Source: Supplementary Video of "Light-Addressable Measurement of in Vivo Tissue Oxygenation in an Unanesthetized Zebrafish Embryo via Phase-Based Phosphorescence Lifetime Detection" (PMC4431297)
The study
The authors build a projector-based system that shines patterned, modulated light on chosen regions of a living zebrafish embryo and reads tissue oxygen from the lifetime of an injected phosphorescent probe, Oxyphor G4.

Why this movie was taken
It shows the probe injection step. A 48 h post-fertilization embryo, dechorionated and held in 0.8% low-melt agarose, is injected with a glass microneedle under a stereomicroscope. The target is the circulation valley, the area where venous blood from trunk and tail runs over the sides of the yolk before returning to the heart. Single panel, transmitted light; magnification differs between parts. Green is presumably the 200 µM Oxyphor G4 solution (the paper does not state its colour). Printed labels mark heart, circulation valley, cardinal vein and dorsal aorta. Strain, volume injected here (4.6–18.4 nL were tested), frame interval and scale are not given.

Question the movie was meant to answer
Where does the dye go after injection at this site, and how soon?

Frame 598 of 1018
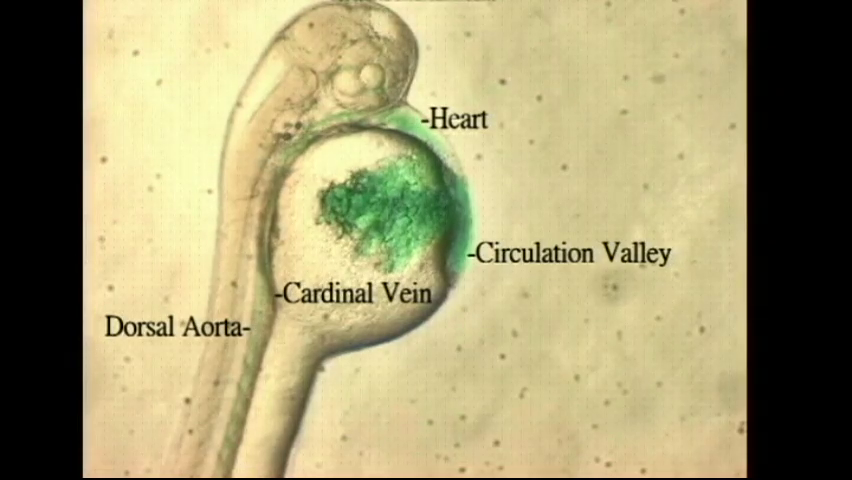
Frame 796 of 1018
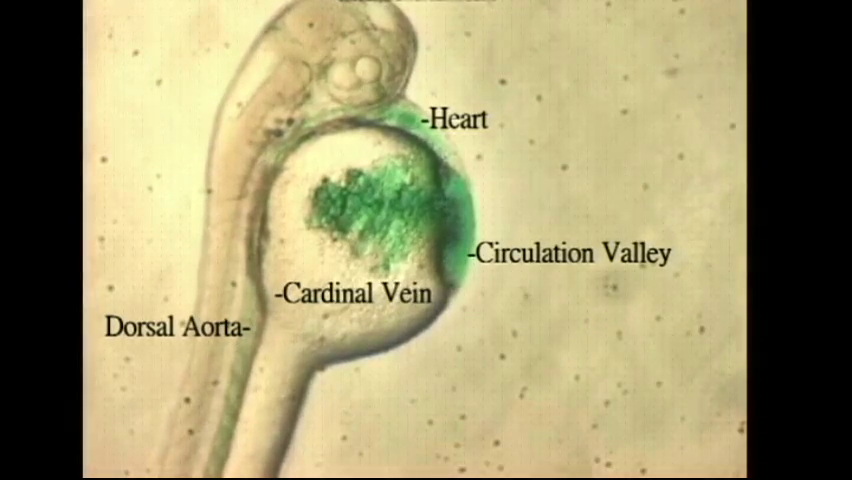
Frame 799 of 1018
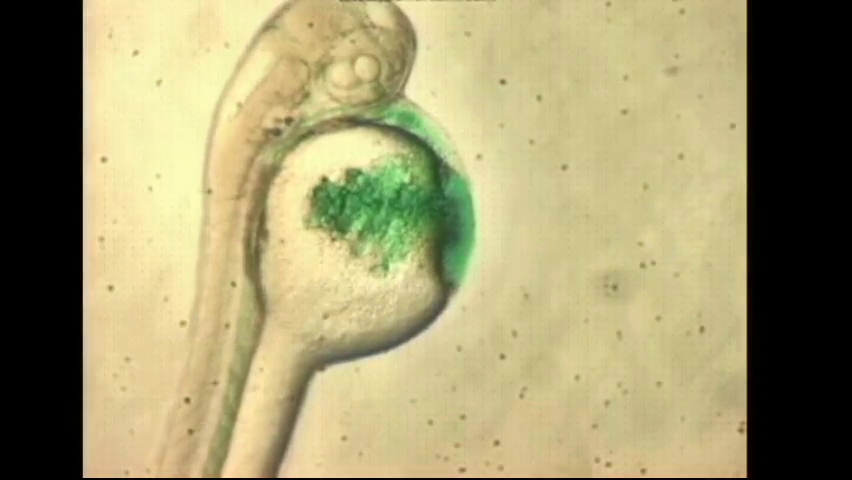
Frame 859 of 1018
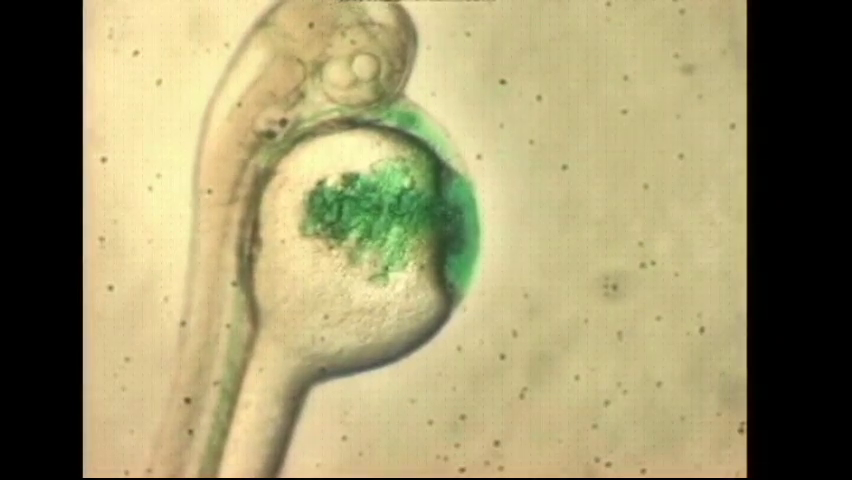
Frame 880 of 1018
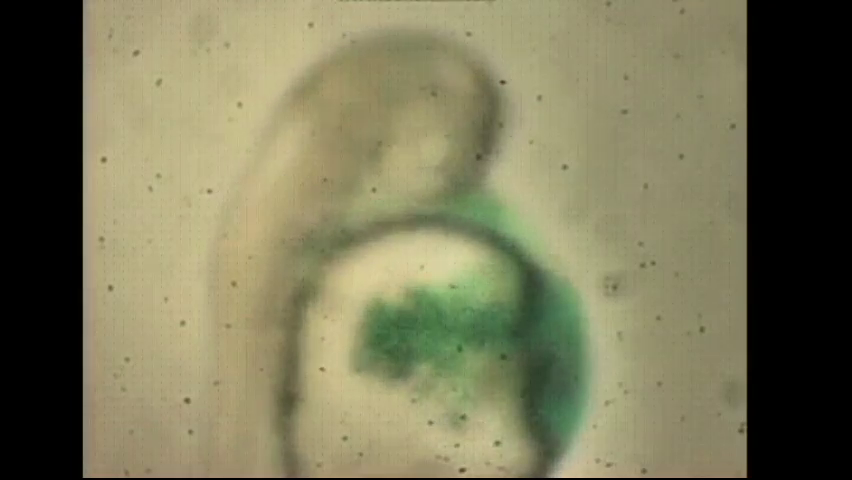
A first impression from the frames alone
Sharp step in dye density between valley pool and heart region suggests a physical barrier. From roughly frame 640, the dense crescent ends headward at an abrupt edge beside a paler zone leading to the heart, and the edge persists to the end, with grain fixed along it. An open, flowing vein emptying into the heart should show a continuous or streaming gradient. A long-lived step suggests two compartments: for example a subepidermal pocket beside the vein, a collapsed or clotted stretch of vein, or the pericardial wall. It bears directly on whether probe in the valley can still reach the circulation.

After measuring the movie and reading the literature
Dye step sits at the heart-sac edge
In one zebrafish embryo injected with dye over the yolk, the dense green pool ends in a sharp line near the heart; the line falls within a few pixels of the edge of a sac already visible before injection, and dye still reaches the heart and trunk.

What cannot be tested comes first. There is one movie of one embryo, with no vessel, red-cell or clot label and no depth information, so the cause of the edge is inferred.

The first reader saw a lasting sharp step in dye between the dense crescent over the yolk and a paler zone leading to the heart, and proposed a barrier: a pocket, a clotted vein or the pericardial wall.

The step is real. A colour-ratio density rises from about 0.08 to 0.46 across it, and its position stays within a few pixels in 9 of 9 frames sampled from 499 to 795. It reappears after the zoom, 6-12 pixels wide. It forms by about frame 500, earlier than reported.

It is not a drop from pool to heart. Dye is dense in the heart (0.64), falls to 0.16 just before the edge, then rises to 0.68 in the pool. A pale gap lies between two dense bodies. Frames taken before injection already show a wedge around the heart, bounded by a thin membrane that closes on the yolk at about -15 degrees; the dye edge later lies at about -18 to -22 degrees, some 4-11 pixels headward. The match is close but not exact: the corner was read by eye, the inner edge was poorly located, and the wedge's tail end is grainy tissue rather than clear fluid. The most likely reading is the normal limit of the pericardial sac.

A blocked vein is poorly supported. Dye appears in the valley at frame 403-405, in the heart at 409-413 and in the trunk at 505, while clear yolk and background stay flat. A patch inside the pool changes with the heart in both shots, but only modestly above time-reversed nulls, so it is weak support for coupling and does not prove flow.

Persistence needs no barrier. About 17 beats separate frames 407 and 859; at a published 48 hpf output they move under 1 nL, against 9.2 nL in the paper's pictured embryo. This embryo's own volume and output are unknown.

One doubt remains. Heart and trunk tint level off after about frame 600 while the pool stays dense and bulges into the yolk. Dye may sit partly in a leaked pocket; recirculation explains the plateau as well.

The source paper does not discuss the step in the passages read, but Fig. 3 draws and labels the pericardial cavity, heart and circulation valley separately, and 3c shows the same edge. The finding is ordinary anatomy outlined by dye.

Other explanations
1. Leaked pocket beside the vein, bounded by the same sac edge. For: pool bulges and indents the yolk; heart and trunk tint level off after about frame 600 (heart 0.410 to 0.410, trunk 0.080 to 0.084) while the pool creeps 0.318 to 0.344. Against: fast early passage to the heart; levelling also fits recirculation; beat-linked patch in the pool (weak). As an account of the pool's contents about 40%; compatible with the best explanation.
2. Clotted or collapsed vein. For: dark patch near the edge could be stuck cells. Against: edge lies near a pre-existing landmark and forms within about 100 frames of valley filling; dye reached and stayed in the heart. A clot forming later is not directly tested. About 7%.
3. Only optical thickness of one continuous channel. For: heart and pool are about equally green; inflow strip is thin. Against: a visible corner lies close by. About 15% as sole cause; thickness surely contributes.
4. Image artefact (focus, gain, compression, splice). Against: survives two magnifications, two exposures and a colour ratio. Under 3%.

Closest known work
Nearest: PMC4431297 (source, opened): same experiment, very likely the same embryo; Fig. 3c shows the edge and labels the parts. What is left as new is only the measured density profile and its match to the pre-injection corner.
PMC12510664 (opened, passages): lists pericardial space and duct of Cuvier as distinct injection sites at 2 dpf; no dye step.
PMC10799447 (opened, passages): injects about 4 nL into the common cardinal vein, stage given inconsistently as 30 or 48 hpf; no dye boundary.
PMC13262856 (opened, passages): 48 hpf cardiac output and heart rate, used for the washout estimate only.
PMC7832305 (opened, passages): lists common cardinal vein and pericardial cavity as separate sites.

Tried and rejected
First frequency map mixed drift with heartbeat and was discarded. First heart-correlation script failed on indexing, redone. The end-shot width of about 30 px was inflated by texture; slope widths replaced it. Kymographs showed no clear cell streaks crossing the edge, but at every second frame they would probably miss them and no positive control was seen, so this counts neither way. My earlier statement that step and corner agree within about 5 px was by eye; the unwrapped test gives about 4-11 px. Later drainage is untestable: the cut at frame 871 hides an unknown time gap.

